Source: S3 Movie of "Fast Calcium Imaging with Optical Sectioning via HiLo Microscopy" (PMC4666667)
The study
The authors build a camera-based microscope that switches quickly between laser-speckle and uniform illumination. They use it for calcium imaging in the spinal cord of living zebrafish embryos at the 26- to 30-somite stage, mounted on their side in agar and paralysed with α-bungarotoxin, at room temperature.

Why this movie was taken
It tests the method at its highest frame rate. Motor neurons express the calcium sensor GCaMP5G (s1020t Gal4 driving UAS:GCaMP5G), which is brighter when calcium rises. No stimulus is described. Upper panel: HiLo image, computed from one speckled and one uniformly lit raw image. Lower panel: wide-field, the uniformly lit image of the same field. Both are shown in a black-red-yellow colour scale. Recorded at 100 frames per second; the label says displayed at 50. The clock runs from 0.5 to 3.7 s in the frames supplied; the exact interval between file frames is not stated. Scale bar 5 µm. Cell parts are not marked.

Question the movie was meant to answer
Does fluorescence change in these neurons over a few seconds, where and when, and how do the two imaging modes compare?

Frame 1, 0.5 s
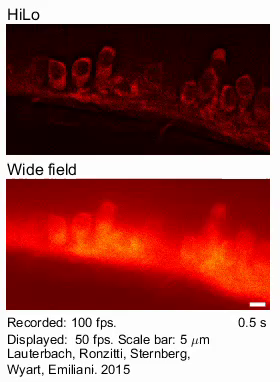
These are motor neurons of the embryonic zebrafish spinal cord, the cells that carry the cord's output to muscle. At about this age, other studies show that electrically coupled pacemaker-like interneurons rhythmically depolarise motor neurons on one side together, then the other, producing spontaneous coiling. Depolarisation opens voltage-gated calcium channels, and GCaMP5G brightens as it binds the calcium. α-Bungarotoxin blocks acetylcholine receptors on muscle, stopping movement while the central rhythm can continue. The movie therefore tests whether the network fires unprompted, and which cells join in.

In the HiLo section, roughly ten somata sit in two loose clusters above a continuous band, probably their neurites and axons along the ventral cord. Most somata are rings, because the sensor fills the cytoplasm and is largely absent from the nucleus. A faint curved process beyond the cord's edge may be a motor axon leaving for muscle. Wide-field merges cells and band because it adds out-of-focus fluorescence.

The sensor is dim in HiLo somata and no cell stands out strongly, which fits a quiet network between bursts. One frame cannot establish that baseline, since brightness also reflects how much sensor each cell expresses.

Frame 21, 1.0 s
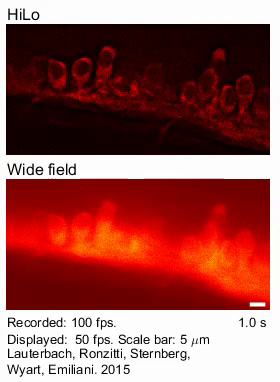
The motor neurons rest for the first few tenths of a second, and then a small set of them begins to load calcium. Until about 0.8 s the ring-shaped somata in both clusters and the ventral band hold a steady GCaMP5G signal in both imaging modes. From about 0.8 to 0.9 s the tall soma at the end of the first cluster, the stalked soma on the outer side of the second cluster and, more weakly, the large soma near the middle of the second cluster start to climb together. By 1.0 s the HiLo rise is still only about 4 to 9 percent, easily missed by eye. A thin process lying between the two clusters has risen by about a tenth.

The flat start gives a real baseline: no decay from an earlier burst is present. Probably a depolarisation has now reached these cells and opened voltage-gated calcium channels. The thin process would show it early because it has much membrane for little volume.

The somata hold their positions, as expected under α-bungarotoxin, and an uninvolved soma of the second cluster stays flat. A focus change or movement is therefore a poor explanation.

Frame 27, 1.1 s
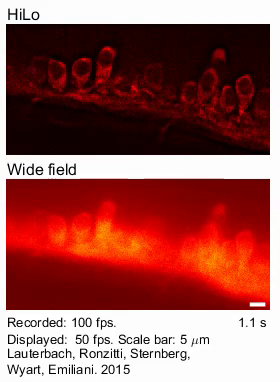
Three motor neurons are now loading calcium together. The tall soma of the first cluster and the stalked soma of the second have each gained about a quarter in HiLo signal, near the tall cell's base and around the stalked cell's nucleus. The large middle soma of the second cluster has gained about half as much and is easily overlooked, though its own stalk already matches the others. All three rise in wide-field too, well beyond the frame-to-frame flicker.

This probably reflects sustained depolarisation with calcium channels open, slowed by GCaMP5G; in older zebrafish its motor-neuron signal lags locomotor output by about 0.3 s (PMC8966775). The third cell's smaller rise means a smaller load or less responsive sensor, not a later start.

Thin processes share the event. The one between the clusters has gained about a quarter, and the stalked cell's lower stalk brightens as fast as its soma. The ventral band as a whole barely changes, presumably because a few active processes are diluted among many silent ones. The presumed motor axon shows no clear change.

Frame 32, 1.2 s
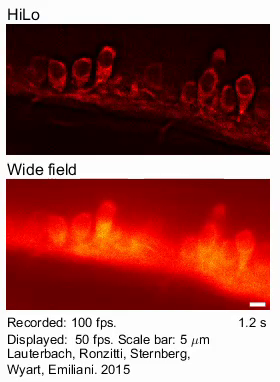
All three motor neurons are plainly filling with calcium, and their processes now show it along their length. The tall cell's base and the stalked soma are nearly half brighter than at rest in HiLo, and the middle soma of the second cluster about a quarter. A thin process can be followed from the base of the middle soma toward the first cluster, another runs from the foot of the stalked cell toward the middle one, and the tall cell's process leaves its base along the ventral band. They emerge because calcium is rising in them, since uninvolved structures nearby do not sharpen in step.

Depolarisation probably holds calcium channels open in soma and neurites alike. The shared start in separated cells fits a common drive, as expected if pacemaker-like interneurons reach many ipsilateral motor neurons through gap junctions (PMC8492062), but the movie does not show those connections.

The first well-labelled soma of the first cluster also begins a small rise. The small neighbours in the second cluster look slightly dimmer in HiLo while wide-field shows no fall. That is probably dark haloing from the HiLo calculation, not a loss of calcium.

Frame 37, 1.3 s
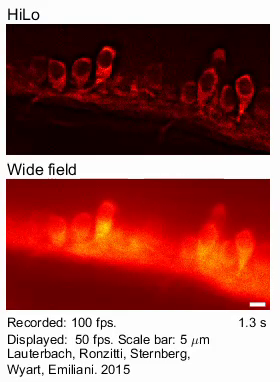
The same three motor neurons go on loading calcium at a nearly constant rate. The tall cell's base and the stalked soma are now about two thirds above rest in HiLo and the middle soma of the second cluster about two fifths. That third cell becomes obvious here, chiefly below its nucleus, because it has risen far enough to stand clear of its surroundings. It started with the others, so this is not later recruitment.

The steady climb suggests that calcium channels still admit calcium faster than the cells remove it, although slow sensor binding can also stretch the rise. The bases and stalks lead the cell tops, probably because they are closer to thin neurites that fill quickly.

The thin process between the clusters has nearly stopped rising, while the somata climb on. A small compartment comes to balance with its calcium influx sooner than a large one, so this need not mean that the drive is ending. The first soma of the first cluster has risen by nearly a tenth, a weak response. Its immediate neighbour stays flat in HiLo.

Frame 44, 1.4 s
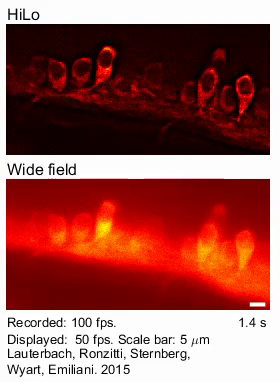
The three active motor neurons keep accumulating calcium, and the signal is spreading evenly through each cell. The tall cell's cap, which lagged its base, has caught up, and both now stand about nine tenths above rest in HiLo. The stalked soma has risen as much, and the middle soma by more than half. Probably calcium that entered across the whole surface, including the neurites, is still building up in these large volumes.

The thin process between the clusters behaves differently: it reached its maximum at about 1.35 s and has levelled off. The stalked cell's lower stalk is also slowing. Because thin processes follow changes in influx more closely than somata, this suggests the influx is no longer growing.

The first soma of the first cluster has gained about a tenth in HiLo, spread around its ring, so it takes part weakly. A diffuse wide-field rise around it suggests out-of-focus active neighbours too. The second soma of that cluster and the topmost soma of the second stay flat although they carry plenty of sensor. Weaker drive or lower excitability could account for the range.

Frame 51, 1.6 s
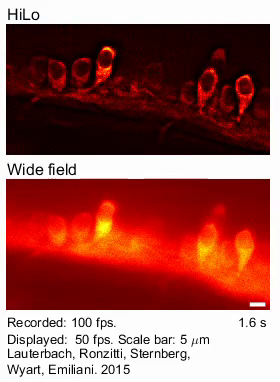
The three motor neurons are still climbing, at almost the same pace. The tall and stalked somata now exceed twice their resting HiLo signal in places, and the middle soma of the second cluster has gained about seven tenths, filling a continuous ring and a tapering stalk. The tall cell is as bright in its cap as at its base in HiLo, while its base still dominates in wide-field, probably because thicker cytoplasm adds more light there.

The rise has lasted about 0.7 s, longer than a single spike usually needs to bring this sensor to its peak. Sustained depolarisation or repeated spiking is therefore likely. Motor neurons in other embryos near this age show depolarisations of about half a second (PMC4179717), and their pacemaker interneurons can hold plateaus of about 1.2 s (PMC3525839), so the duration suits a network event.

The thin process between the clusters now drifts slightly down while the somata rise. Probably influx is starting to weaken, and the somata, with slower turnover, have not yet shown it. The first soma of the first cluster is near its small maximum, with no new recruit.

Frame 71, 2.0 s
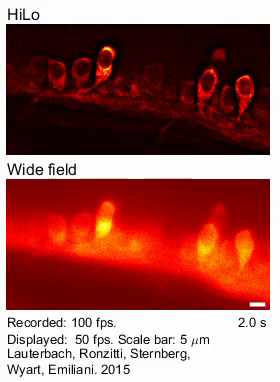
The three active motor neurons reach their calcium maximum and begin to recover within this interval. Their somata peak at about 1.75 s, with the HiLo signal a little more than double rest in the tall and stalked cells and nearly so in the third, and by 2.0 s they have each lost about a tenth of the rise. There is a rounded peak with no lasting plateau, so removal overtakes entry soon after entry weakens.

The thin processes are well ahead. The one between the clusters and the one at the foot of the stalked cell have lost a third to a half of their rise, and the stalk itself about a third. The tall cell's process is falling too. Thin neurites have much membrane for little volume, so pumps and exchangers clear them sooner than somata. Because they report faster, the main depolarisation probably faded at around 1.5 s, before the somatic peak.

The same sensor falls quickly in the processes, so the slower somata are not limited by sensor unbinding alone. The weakly active first soma is declining as well, and no new cell joins.

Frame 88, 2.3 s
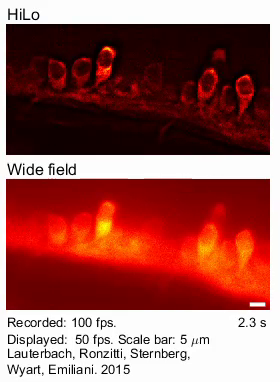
The motor neurons are in clear recovery, with calcium removal exceeding entry in all three active cells. Their HiLo signals lose roughly a further sixth to a quarter of the peak rise over these 0.3 s, and wide-field shows the same fall. The tall cell's base leads, dropping faster than its cap, just as it led on the way up. The third cell's stalk and the stalked cell's lower stalk have roughly halved.

Probably the depolarising drive is over and calcium channels are mostly closed, leaving pumps and exchangers to lower calcium. The base and stalks join thin neurites that clear quickly, so calcium may be drawn down from that end, while the cap, cut off by the nucleus, follows late. Diffusion along the cell is a guess here, since local pumping could give the same order.

The thin process between the clusters has lost about three quarters of its rise and shows no rebound, which argues against a strong new burst. Bleaching is a poor explanation, because the uninvolved topmost soma of the second cluster keeps its signal.

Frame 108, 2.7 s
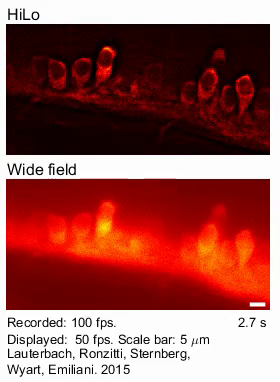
All three active motor neurons continue to clear calcium along smooth, decelerating curves. Over these 0.4 s the HiLo rise in each soma falls by roughly another quarter, and the tall cell's base has reached half of its peak rise, ahead of the cap. No step or rebound interrupts the fall, so there is no sign of a second burst.

The thin processes are almost back to rest, and the stalks are well below half. Soma, stalk and process therefore recover in order of thickness, which is what membrane pumping predicts, since a thin branch has more pumping surface for each unit of volume. Probably the depolarising drive has ended or become sparse. The matched timing in separated cells fits a shared drive ending, though similar clearance and sensor kinetics would also align them.

The first soma of the first cluster has fallen to about half of its small rise, in keeping with a weak version of the same event. Uninvolved somata keep nearly the same signal and all cells hold position, so bleaching or focus drift is less likely than calcium removal.

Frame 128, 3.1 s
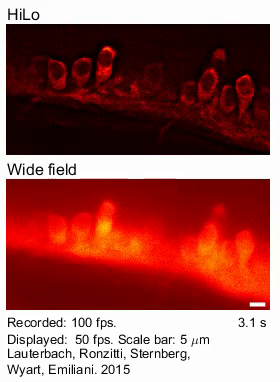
The three active motor neurons pass the halfway point of their recovery. Most of each soma has lost half of its peak GCaMP5G rise by about 3.0 to 3.1 s, some 1.3 s after the peak. The tall cell's base got there earlier and its cap is among the last regions to do so. No soma rebounds and no neighbour joins, so the network has not delivered another strong burst.

The sensor alone probably cannot set this pace. Related GCaMPs release calcium at about 1 to 5 per second near room temperature (PMC5138832), which would halve the signal in roughly 0.15 to 0.7 s, and in this embryo thin processes halved within about 0.4 to 0.7 s of their own peaks. Slow extrusion of a large somatic load is the likelier limit. Calcium bound to the sensor itself adds buffering that slows it further, and occasional residual spikes could prolong it.

The thin processes and ventral band are now back at baseline within the flicker. That leaves the remaining signal almost entirely in the somata and their stalks.

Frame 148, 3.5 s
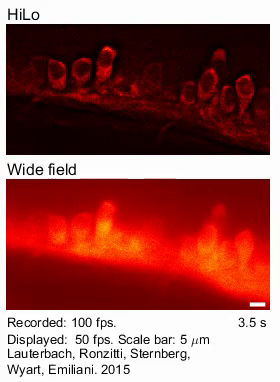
The three active motor neurons move slowly closer to rest by smooth calcium removal. Their HiLo rises shrink by about another fifth over these 0.4 s, in the tall cell's cap and base as well as in the stalked and middle somata of the second cluster, and wide-field shows the same slow fall. No soma rebounds, so pumps and exchangers probably face little new calcium entry.

The fall has slowed as the remaining load has shrunk, as expected when extrusion depends on how much calcium is left. About a third of the peak rise still remains in the somata, more in the cap and the stalked cell than at the tall cell's base. The stalks keep only a sixth or so.

The ventral band and its wide-field glow scarcely change, having already returned to baseline, so they give no sign of a further group of cells recovering now. Uninvolved somata are also steady. Any bleaching is around a percent, too small to explain the decline.

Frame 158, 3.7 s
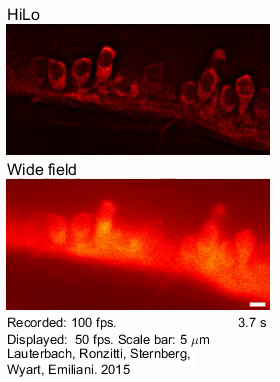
The motor neurons are still recovering as the record ends, with no second event under way. The stalked soma, the tall cell and the middle soma of the second cluster each lose a little more GCaMP5G signal over these 0.2 s in both imaging modes. The slow curve continues without levelling off or turning up. The thin processes, which were the first clear sign of the earlier event, also stay at baseline. That makes the start of a new depolarisation unlikely.

Roughly a third of the peak rise remains in the somata, so extrusion has not finished nearly 2 s after the peak. The pause itself is unremarkable: in other embryos spontaneous events run at about 0.6 per second at first and become rarer than one in ten seconds by 26 to 29 hours (PMC3525839).

The movie therefore supports one slow calcium event shared by three motor neurons and their processes, with a weak response in a fourth soma. HiLo separates somata, stalks and thin processes from their neighbours, whereas wide-field dilutes them in out-of-focus signal. Calcium alone cannot show whether a shared pacemaker drove them.

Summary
Motor neurons in the embryonic cord probably depolarise, calcium enters through voltage-gated channels, and GCaMP5G brightens, with pumps and exchangers later restoring rest. That chain is known from other work; the movie shows only the fluorescence. All cells were steady until about 0.8 s. Three motor neurons then began rising together at about 0.8 to 0.9 s: the tall cell of the first cluster and the stalked and middle cells of the second. They climbed almost linearly to a rounded peak at about 1.75 s, when the HiLo signal of the tall and stalked somata had more than doubled. They then fell smoothly, halving the rise by about 3.0 s, and were still about a third of the way up at 3.7 s. There was no second event. A fourth soma, the first well-labelled one of the first cluster, rose by only about 14 percent.

Thin processes of the ventral band joined in. The one between the clusters peaked at about 1.35 s and halved by 2.0 s, well before the somata. The stalks lay in between.

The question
Yes: fluorescence changes over seconds, in three somata, their stalks and a few thin processes, weakly in a fourth soma, while other well-labelled cells stay nearly flat. Both imaging modes give the same time course. The fractional rise is larger in HiLo, about 115 percent for the tall cell against 45 percent in wide-field, where haze dilutes it. HiLo also shows the dark nuclei, tapering stalks and active processes. It has a cost: small cells beside the active ones appear to dim by up to about 13 percent in HiLo while wide-field shows a slight rise, so that dimming is probably a halo of the calculation. Cells kept their positions and uninvolved somata kept their sharpness, so a focus shift is not needed. The answer is clear for where, when and how the modes compare. It is limited by the display scale, which may not be proportional to calcium, and by a single event.

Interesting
1. Calcium rises and falls sooner in thin processes than in somata. The process between the clusters reached half its rise about 0.3 s before the somata and recovered within about 0.7 s of its peak, against 1.3 s. I am confident of the order. Surface-to-volume ratio is the likely cause, so the processes probably track the depolarisation best and place its end near 1.5 s. Simultaneous patch recording would test this.

2. The three active cells start together within about 0.1 s, although they sit in separate clusters. In other studies, pacemaker interneurons depolarise ipsilateral motor neurons through gap junctions (PMC8492062). A shared drive would fit, with moderate confidence. Depolarising glycine input during a contralateral coil is also known (PMC4179717), though it is not thought to drive firing. Repeated events before and after gap-junction and glycine-receptor block would separate them.

3. Neighbouring motor neurons differ greatly in calcium load, from more than doubling to no detectable change. I am confident of the difference, not the cause. They may differ in type, maturity, drive or sensor level. In other work, CaP motor neurons at 24 hours had two- to threefold larger currents than another primary type, MiP (PMC6013100), so excitability is a candidate. Tracing each axon after imaging would test this.

